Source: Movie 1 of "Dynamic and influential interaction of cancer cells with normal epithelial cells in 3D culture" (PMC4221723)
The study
The authors grow human breast cancer cells (MDA-MB-231), alone or mixed with non-cancerous epithelial cells, inside a reconstituted basement membrane gel (Geltrex), and use time-lapse microscopy to follow cell shape and movement in 3D.

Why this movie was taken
It is part of the basic description of the cancer cells cultured alone in 3D. No epithelial cells and no drug are present. All cells are labelled with GFP (green), which marks the cells and does not report any activity. The paper calls clumps of cells "aggregates" or "masses"; it refers to a large mass in the upper half of the field. Single panel, spinning disc confocal, one Z-plane only, so cells above or below the focal plane look blurred or are not seen. The caption says one image per minute for 14 h 53 min; the printed clock (h:min:s) runs from 0:00:00 to 14:58:00, and the file has about 450 distinct frames, so new images are about 2 min apart. Scale bar 80 µm.

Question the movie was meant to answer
How do the shape, position and grouping of MDA-MB-231 cells behave over time in a 3D gel?

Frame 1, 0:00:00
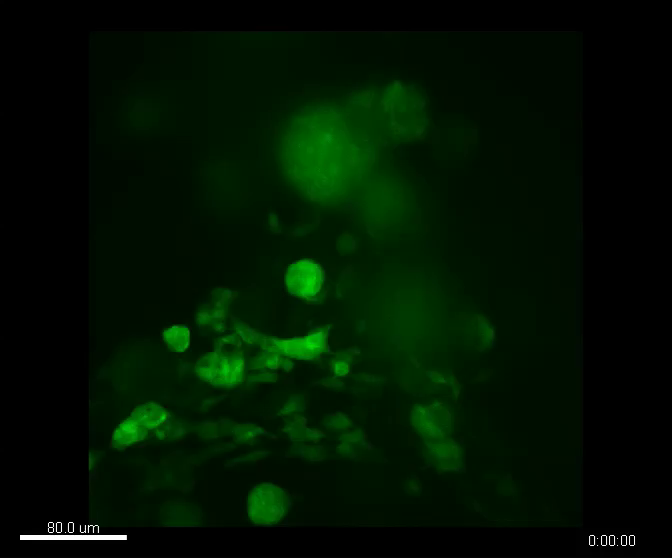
These are MDA-MB-231 cells, a triple-negative, mesenchymal-like breast cancer line, embedded in Geltrex, a laminin- and collagen IV-rich gel. From other work, they make little or no E-cadherin, so their contacts with one another tend to be loose. They grip the matrix through integrins and move either by actin-driven protrusion with actomyosin pulling up the rear, or as rounded cells that squeeze and bleb. Proteases can also open paths through the gel. The movie asks whether cells left alone in this matrix keep their shapes, positions and partners, or exchange them over 15 hours.

At the start the population is already mixed. Some cells are spread and polarized: one in the centre has a broad body and a long, thin extension, about 70 µm in all, which suggests adhesion and traction, though one frame cannot show migration. Fainter spindle-shaped cells lie roughly parallel below it, perhaps along a shared matrix path. Others are round, from about 20 to 30 µm across; the larger ones could be single big cells, cells preparing to divide, or compact clusters. Cells also sit in small, lumpy aggregates, and the large mass above, about 65 µm wide, is blurred because it lies mostly outside the focal plane. GFP brightness therefore tells us about cell position and depth, not activity.

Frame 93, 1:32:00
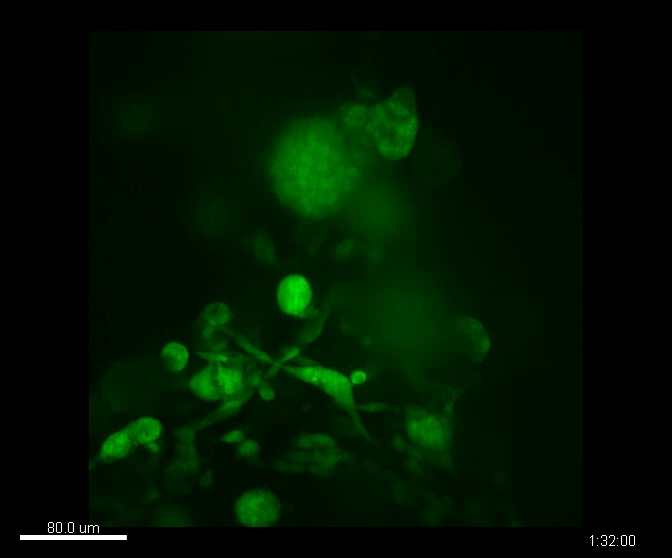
The spread cells remodel and travel within minutes and most round cells hold their shape, while the compact clusters are quieter but already change at their edges. The central cell shortens into a rounder body by about 0:16, then re-elongates and advances away from the neighbouring aggregate, ending as a spindle with a thin process at its far end. Its body moves roughly 25–30 µm relative to the round cells, just under 20 µm/h, which fits protrusion followed by actomyosin contraction. The strand once read as its extension stays behind, so it may be a separate cell.

From about 0:24 a small body leaves the smaller aggregate beside the large mass, and by 1:16 it lies some 30 µm farther out after drift, fading as it goes. It is probably a cell escaping a weakly cohesive cluster and leaving the focal plane. The upper part of the aggregate beside the central cell meanwhile opens into a small ring.

From about 0:46, slender cells extend from the junction, forming an X. They probably share contacts or a matrix path, though one plane cannot prove touching. The parallel spindles below have largely rearranged. Round cells shift together, indicating gel or stage drift, and the large mass gains texture without enlarging, so focus or depth probably changed.

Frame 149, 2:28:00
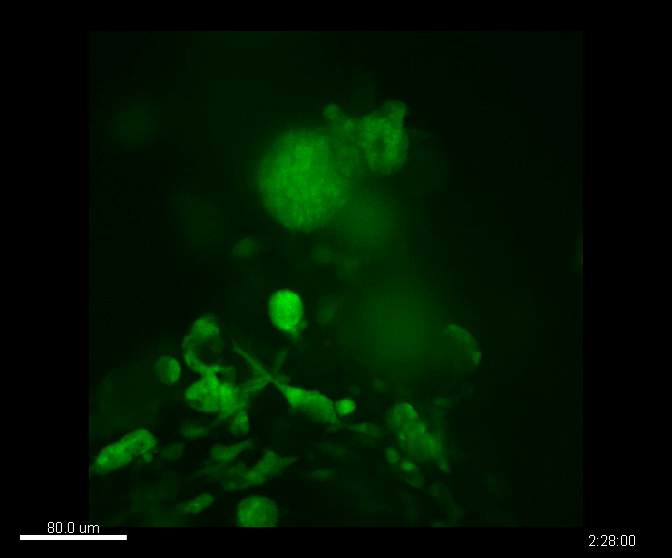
The aggregates now remodel more strongly while the central spindle stalls. In the aggregate beside the X-shaped junction, a rounded profile opens into a crescent arching down to the cells below. This is probably one or two cells stretching along a curved matrix surface or around a cell outside the plane. The aggregate near the large mass also rearranges, pushing out small knobs.

A small round cell below the junction has a tiny satellite from 1:52 to 2:08, perhaps a bleb or fragment. It appears to reach the nearby aggregate by 2:20 and then elongates against it, about 20 µm in all after allowing for shared drift, so round shape does not mean immobile.

The central cell shortens and broadens but stays anchored at the junction, as if contraction now outweighs advance. The two upper arms shorten, and one loses its apparent link to the aggregate, consistent with weak, reversible contacts. The large mass merely drifts.

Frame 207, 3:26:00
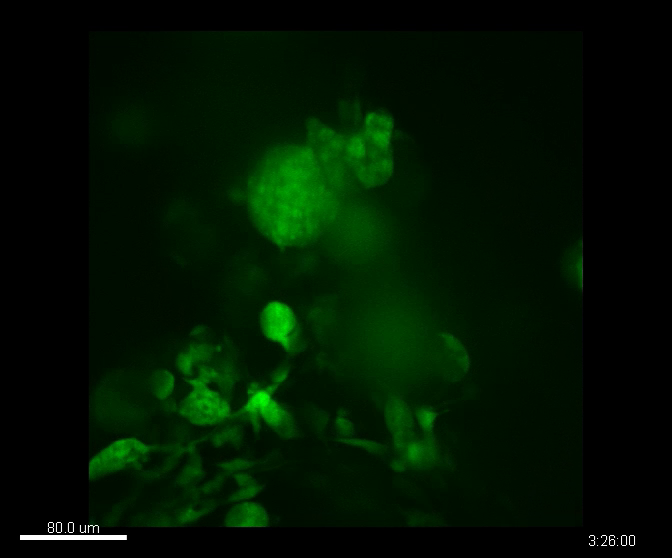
The cells at the X-shaped junction are pulling inward. The central cell's far end retracts about 25 µm after allowing for drift, leaving the small round cell behind, while its near end stays at the junction. Contraction with the adhesion kept at one end would do this, and it undoes most of the earlier advance, so that excursion was largely not lasting migration.

From about 2:48 cell material thickens at the junction, and by 3:26 a bright, compact body sits there. It is probably an arm cell rounding up against the central cell, though cells stacking in the plane would look similar. One upper arm disappears. The other shortens to a stub by about 2:58, then extends again until its swollen tip lies just under the bright round body, so this arm is still protruding. That bright body is about 25 µm across, more than twice the width of the small round cells nearby, so it is probably a compact cluster; its basal extension has broadened.

In the neighbouring aggregate, the crescent breaks into lumps while the cells below compact. A thin process now reaches from the elongated cell group below toward the junction, and the aggregate on the opposite side opens into separate lobes. The large mass shows small knobs, perhaps surface cells probing the gel or just a focus change.

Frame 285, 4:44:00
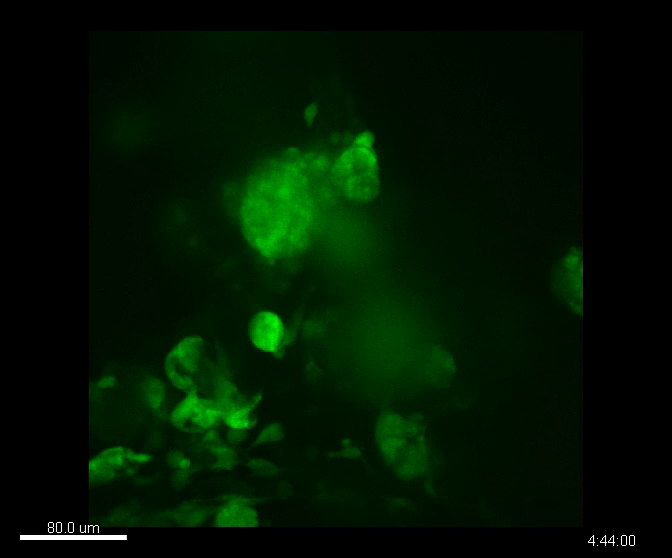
The X-shaped junction dissolves as its cells are reabsorbed into or against the neighbouring aggregate, so partnerships here turn over within about an hour. The compact body persists to about 3:54 and then disperses; around 4:04–4:18 one arm stretches toward the bright round body and a tapered cell spans the gap beside the aggregate. Both then shorten, leaving a bright lobe with a short hook by 4:44. Failed anchorage at the tips plus actomyosin contraction could explain this. A teardrop-shaped cell is left apart, though its identity is uncertain.

The aggregate's upper lobe opens into a ring around a dark interior, probably cells wrapped around matrix or an unfocused cell. The opposite aggregate re-compacts, reversing its earlier separation.

Beside the large mass, knobs on the smaller aggregate give way to small separate bodies. One becomes a spindle and moves roughly 10–15 µm away from that aggregate between 4:18 and 4:44, mostly along the rim of the large mass rather than outward. Weak cohesion and local traction would allow this, although entry from another plane is possible. The aggregate left behind rounds up.

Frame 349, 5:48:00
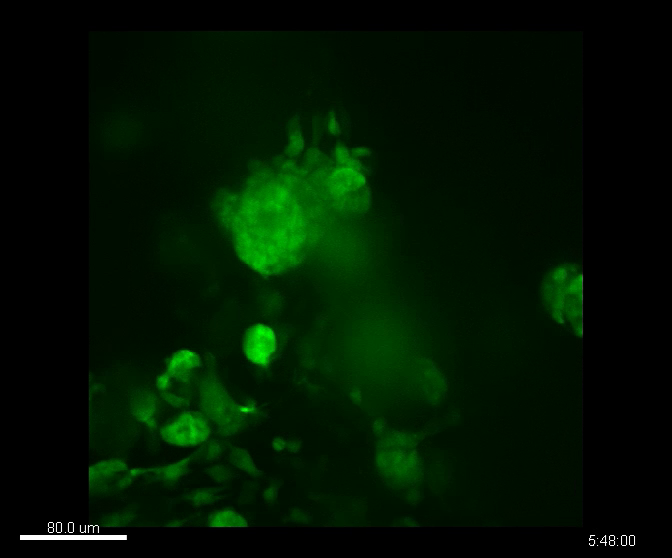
Cells are now streaming out of the smaller aggregate and the adjoining rim of the large mass, so single departures have become multicellular dispersal. From about 5:12 this edge grows pointed processes. By 5:48 several roughly parallel spindles reach outward, some seemingly detached and about 20 µm past the former edge after drift, while the aggregate's in-plane profile shrinks. Weak cohesion plus integrin traction along a shared matrix path would explain this, though a focus change could add cells. The spindle that had already separated moves less than 10 µm in this hour, so leaving the cluster does not guarantee onward migration. The large mass also bulges on its opposite flank, favouring active surface cells over my earlier "merely drifts".

In the lower aggregate, the ring collapses into small lobes and the cells beneath round into a smooth oval, while the hooked lobe spreads into a broad, triangular cell with a spiky tip, probably probing the gel. Elongated cells below link into a strand by 5:16, which later thins.

A small round cell nearby becomes two bodies by 5:48: possibly division, but blebbing or overlap is not excluded.

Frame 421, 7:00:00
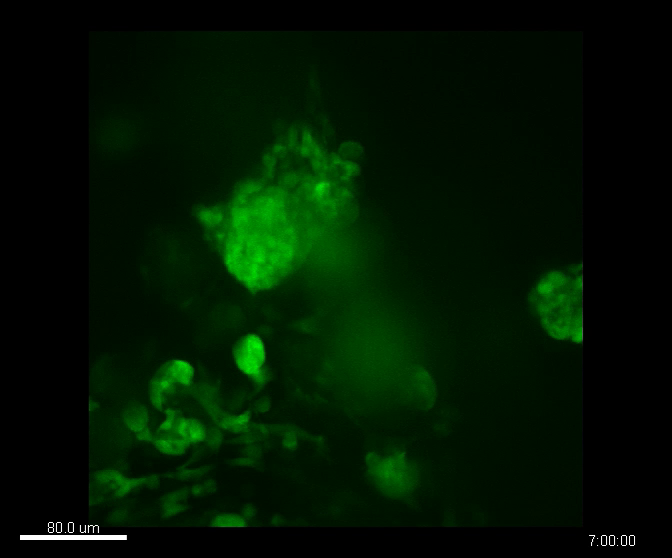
A leading cell leaves the rim of the large mass while most cells behind it pack down. The outermost bright body, the tip of a spindle at 5:48, rounds up and travels about 35 µm outward by 6:20, roughly 65 µm/h after drift, then blurs into a faint, slender column, probably as it leaves the focal plane. By 6:24 most other spindles have given way to short, rounded bodies packed against the edge, and by 7:00 the smaller aggregate beside it has lost its smooth outline within a lumpy fringe. Most protrusions therefore fail to become escapes, probably because contraction outpaces adhesion. The opposite flank resolves into separate knobs that push out to a point.

Below, the broad triangular cell narrows and its spiky tip gives way to a thin strand, about 60 µm long by 7:00, possibly joining several cells. The neighbouring crescent re-forms, the smooth oval breaks into lobes, and nearby rounded cells give way to aligned spindles.

The presumed dividing pair appears as a single body again by about 6:04, so blebbing or overlap now seems likelier than division.

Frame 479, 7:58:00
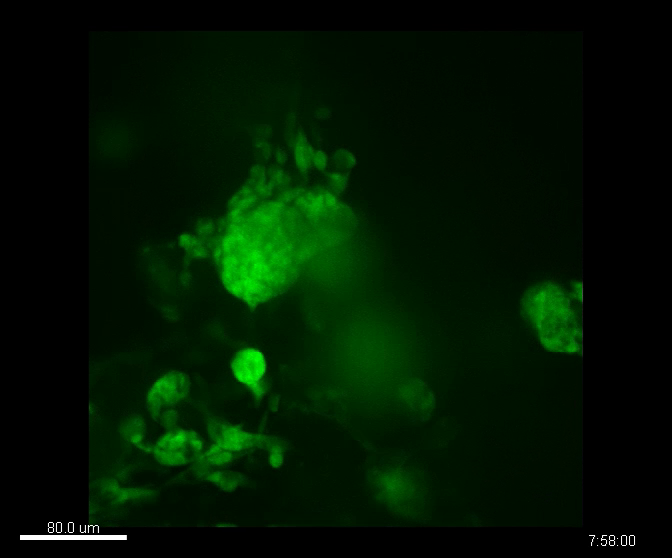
The rim of the large mass is loosening again after its packed phase. From about 7:14 the fringe opens into separate round bodies and spindles, with dark gaps behind some; one rim cell becomes a bright sphere within about two minutes and draws out into a spindle by 7:26, so shape switching here takes minutes. By 7:58 one small body lies about 60 µm beyond the mass's edge, though it could have entered from another plane. The knobs on the opposite flank also spread outward roughly 15 µm, stringing into a loose chain. Weak cohesion with integrin traction still fits, and the main mass stays compact.

Below, the thin strand keeps a tapering tip until 7:44, then loses about 35 µm within two minutes, leaving the small round cell beside it in place. Tip detachment followed by actomyosin recoil would explain such speed, although the tip may have left the plane. A spike on the separate lower aggregate also appears and vanishes. The crescent and its neighbour compact into ovals, while the bright round body keeps its basal extension.

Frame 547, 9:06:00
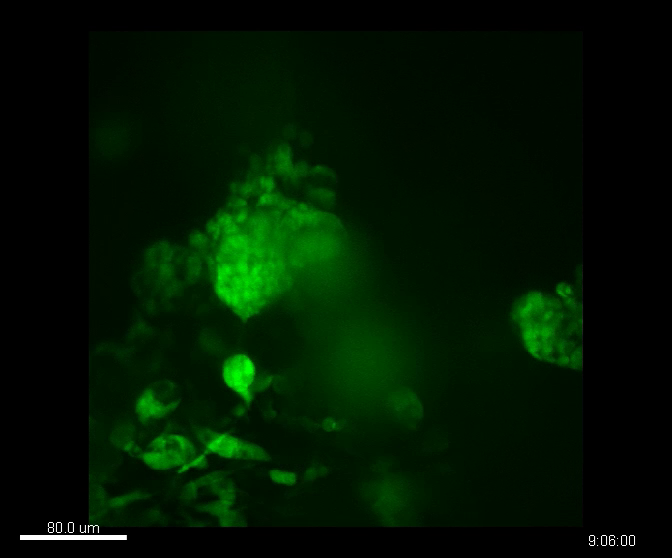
A small round cell beside the tapered cell is probably dividing, the clearest candidate so far. It drops its pear shape by 8:08, becomes a bright sphere about 10 µm across by 8:20, then elongates and pinches into two similar lobes by 8:44–8:56. Mitotic rounding followed by cytokinesis would give this order and pace, though chromosomes are unlabelled. The pair, about 20 µm long, is still together at 9:06, roughly 15 µm farther from the aggregate after drift.

Next to it, the broad cell settles into a tapered spindle while the stranded links around it disappear; a needle-thin process persists on its aggregate side. The crescent aggregate hollows again, leaving a bright wedge and a thin rim.

At the large mass, dispersal reverses once more: the outlying spindles give way to rounded bodies packed on the rim. The flank chain sends a thin process toward the dim cluster beside it until about 8:22, then its outer knobs draw back, and cells fill the gap between mass and cluster by 9:06. The cluster sharpens in place, so focus probably contributed to its appearance. The mass's basal point persists, suggesting a held attachment.

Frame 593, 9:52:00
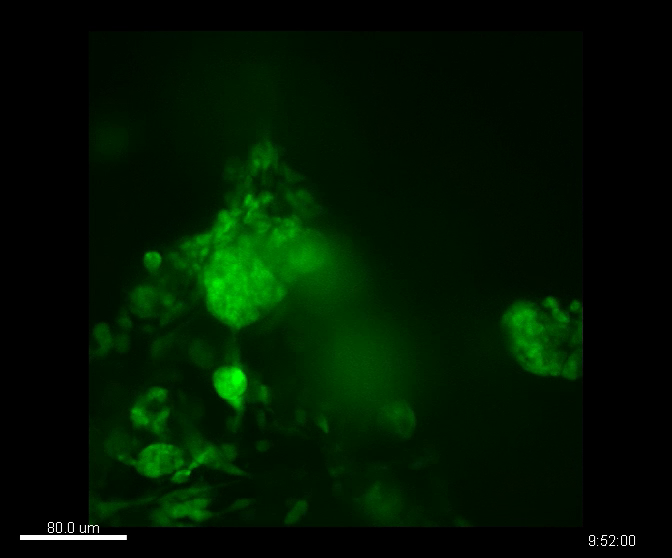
Dispersal from the large mass resumes, with weak cohesion and integrin traction still the likeliest basis. The packed rim draws out into a pointed, gappy mesh of spindles, and the dim flank cluster breaks up into separate spindles and rounded bodies. A small sphere beyond that flank, clear from 9:44, may be rounding for mitosis or entering from another plane. From about 9:14 a faint strand bridges the roughly 30 µm gap from the mass's basal point to the bright round body. It could be a thin process under tension, which fits the held attachment, though contact is unproven.

The presumed daughter pair stays joined, turns lengthwise and moves about 20–25 µm away from the aggregate after drift, at first at about 20 µm/h and faster once it turns after 9:36. This fits early post-division migration, but with no separation one elongated cell remains possible.

The tapered spindle beside it fades and thins but keeps its tapered end, so it has probably flattened or moved partly out of the plane, and a small bright body remains on its needle-like process. The aggregate beside it compacts to an oval, while the hollow one opens into lobes.

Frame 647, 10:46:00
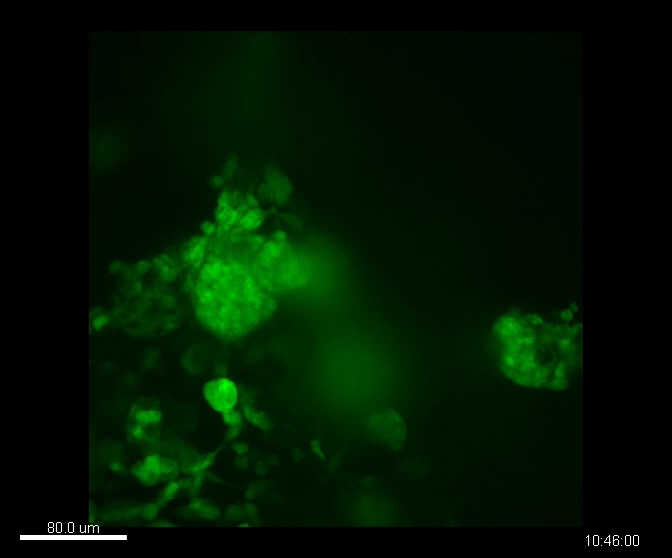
The tip of the large mass sheds bodies in quick succession before its spindle mesh packs down. From 9:52 to 10:02 the rounded tip body moves about 20 µm outward, then blurs from view; smaller bodies leave near the same place at about 10:14–10:20 and 10:26–10:34. At roughly 2 µm/min the first is several times faster than the 0.4 µm/min reported for MDA-MB-231 in soft collagen (PMC11327030), so fast rounded migration, detached fragments or a path tilted out of the plane are all possible. By 10:46 the remaining spindles have become rounded, packed bodies with one larger body at the tip, as if contraction again outweighs adhesion. The scattered flank cells gather into a lacy cluster about 55 µm wide, suggesting regrouping, though focus may contribute.

The cells below the bright round body are rebuilding a linked network. Its basal extension lengthens and, by 10:46, tapers toward the branching spindle cells beneath, probably through protrusion and matrix adhesion, though contact is unproven. A neighbouring cell briefly curls into a loop at 10:00, straightens into a spindle by 10:10, then shortens.

The presumed daughter pair reverses, travelling about 30 µm back sideways after drift, and shows two distinct bodies by about 10:30 before largely leaving the field, which strengthens the division reading. The hollow aggregate re-forms its ring, then collapses into two lobes.

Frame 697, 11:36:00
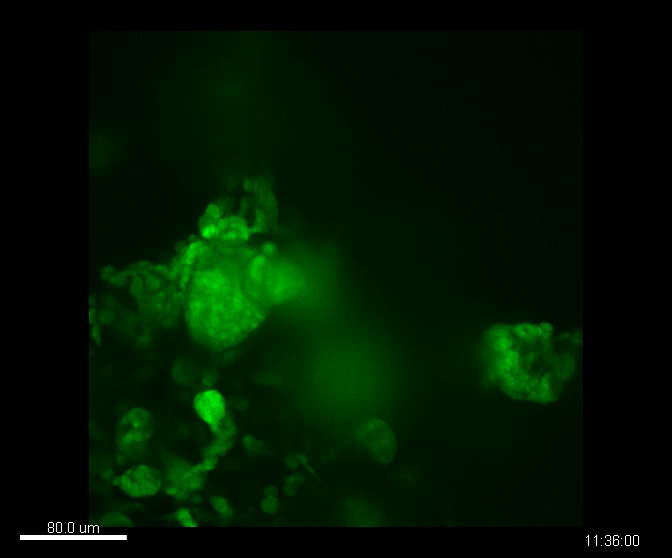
The bright round body and its neighbours are pulling into one continuous cord, so the network rebuilding continues, though not smoothly. The link below that body breaks or leaves focus by about 11:04, then re-forms from 11:20 as a lumpy, curved chain roughly 60 µm long. The body becomes pear-shaped toward it, suggesting tension through a shared adhesion, although single-plane contact remains unproven. The branching spindles farther down are meanwhile replaced by shorter, rounded bodies, and the adjacent aggregate smooths into an oval, probably by contraction.

The lacy flank cluster rearranges again: from 11:20 curved, elongated cells gather along its outer edge while its lower part fades, so the earlier regrouping did not last in this plane. At the tip of the large mass, the larger body stretches into a blade, then an arch encloses a gap by 11:36, while rim cells stay packed below. That implies active reshaping without net dispersal. The hollow aggregate reopens and then fills, another reversible cycle or a shift in focus.

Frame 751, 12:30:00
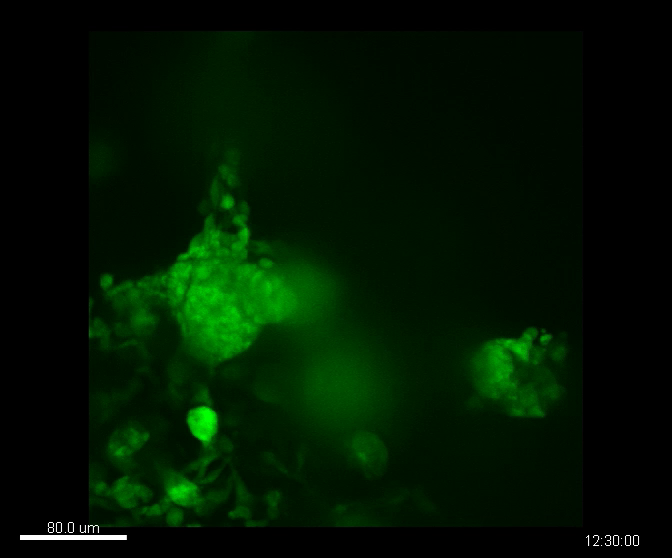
The cells at the tip of the large mass start dispersing again, this time in a column. The arch breaks into separate bodies by about 11:54, which then line up as spindles and small rounded cells. By 12:30 their leading end lies roughly 30 µm farther out after drift, while the rim behind is packed into a broad base. Probably these weakly cohesive cells follow a shared matrix path, though some could enter from another plane.

Below the bright round body, the cord comes apart from 11:54 and, by 12:30, gives way to a fan of thin, branching spindles. My "one continuous cord" was therefore probably a temporary line-up of individual cells. The bright body rounds again without obvious recoil, so it probably bore little tension. A pointed, triangular cell nearby compacts into a bright body, consistent with contraction.

The isolated aggregate across the field also loosens: small round bodies protrude from its upper rim from 11:44, some seemingly detached, though fragments or blebs are possible. The hollow aggregate breaks into lobes, then re-forms a ring.

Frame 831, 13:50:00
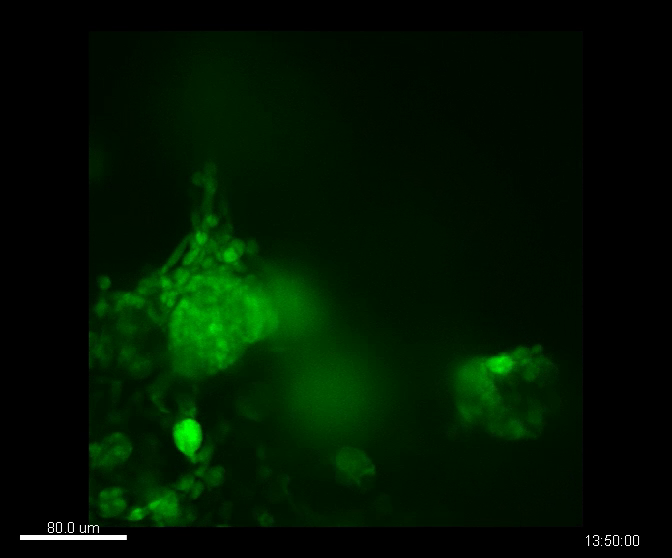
The cells in the column above the large mass pull into alignment but gain no ground. From about 13:10 the packed base draws out into long, parallel spindles converging on the column, yet after drift its leading end stays roughly where it was. By 13:50 one side keeps straight spindles while the other has mostly rounded bodies, so the spindles are probably gripping a shared matrix path without lasting traction.

Below the bright round body, the fan of spindles is also short-lived. A long triangular cell is gone by 12:56, the compact neighbour stretches out with a thin bright process by 13:24–13:36, and rounded bodies replace this strand by 13:50. The bright body meanwhile tapers toward them, probably by renewed protrusion. The base of the mass blurs and loses its point, but a short stub stays on top of the bright body and a curved strand appears between the two from about 13:10, so their link has probably shifted in depth or re-formed rather than simply been lost.

The isolated aggregate's protruding bodies end up gathered along its rim beside a newly bright cell, so its loosening has not become clear escape.

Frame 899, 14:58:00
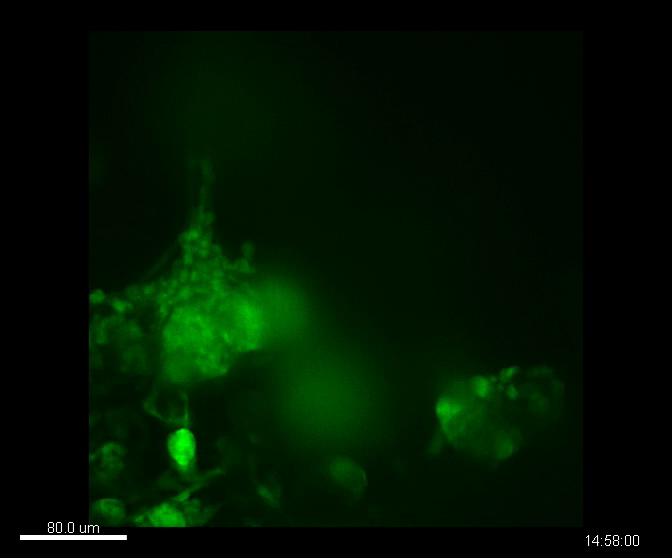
The bright round body keeps a connection toward the large mass. A thin, roughly 25 µm process sharpens from its upper end by about 14:00–14:10 and persists to 14:58, joining the curved strand into a loop beneath the mass. Such a thin, straight process could be carrying tension between the two, though contact is still unproven. On the body's other side, rounded bodies gather into a broad cell by 14:00–14:12, then draw out into branching spindles about 60 µm long, probably through renewed protrusion and matrix adhesion.

The isolated aggregate broadens by nearly 20 µm, its rim bodies loosening into an arc on one flank while a small spike persists on the other, so its loosening has resumed, although it also blurs and focus may add to the width. A cleft marks the large mass from 14:24 to 14:48, then fades, while most rim spindles give way to packed, rounded bodies and the column persists. Over 15 hours, then, cells keep exchanging shapes and neighbours, but the main mass endures.

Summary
MDA-MB-231 cells form a loosely cohesive population in Geltrex. Probably, integrin grip and protrusion pull cells outward, actomyosin contraction pulls them back, and weak cell contacts let neighbours separate and rejoin. Remodelling starts at once: a body leaves the smaller aggregate from 0:24, and the central spindle advances about 25–30 µm by 1:32, largely retracts by 3:26, and loses its X-shaped junction by 4:44. From 5:12 spindles stream from the smaller aggregate and the rim of the large mass, and one leading cell travels about 35 µm before leaving the plane by 6:20. The rim then alternates between loosening (7:14–7:58, 9:46–10:34) and packing into round bodies (9:06, 10:46), before forming a column by 12:30 that remains at 14:58. One small cell probably divides between 8:08 and 8:56. Strands below the bright round body repeatedly link and break, while that body, probably a compact cluster about 25 µm across, and the core of the large mass keep their identity. They and other round bodies shift together by roughly 150 µm, so most of that displacement is gel or stage drift, not migration.

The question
The movie answers it partly. Shape is highly changeable: cells switch between round and spindle forms, sometimes within minutes, and aggregates open, lobe and compact (0:00 against 4:44 and 7:58). Grouping is dynamic at the edges but durable at the core, as the large mass persists while its rim sheds, regains and rearranges cells (7:58, 11:36, 14:58). Position changes locally by tens of micrometres, often reversibly, beneath the shared drift. One focal plane cannot show whether cells truly detached, made contact or entered from another depth, and identical labelling limits tracking to short stretches. The movie therefore gives in-plane speeds for only a few bodies, and no sound escape counts or net change in aggregate size.

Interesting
1. The rim sends cells out in repeated bursts on largely the same side (from about 0:24, 5:12, 7:14, 9:46 and 12:04), at irregular intervals. In other MDA-MB-231 spheroids in basement membrane gel, protrusions likewise extend, retract and merge before a few dominate (PMC13768457). This could reflect cycles of traction and contraction along aligned matrix. Confidence is moderate for repetition, low for any period. Test with z-stacks, matrix reflection imaging or beads, and myosin or ROCK inhibition.

2. Aggregates hollow: the one near the junction opens and refills repeatedly (a ring at 4:44 and 10:08, lobed at other times), while the isolated aggregate keeps a dark interior from about 10:46 to 13:50. Cells may be arranged around matrix or fluid, or around unlabelled debris. Confidence is low, since focus could mimic this. Test with z-stacks, a membrane dye, a laminin label and a death marker.

3. The smaller aggregate, distinct at 4:44, shares one outline with the large mass by 7:58. Between 4:44 and 7:00 their centres stay about 65 µm apart while the gap fills, so cells probably bridge the two rather than one being drawn into the other. Confidence is low to moderate. Test by labelling aggregates in two colours and tracking beads between them.

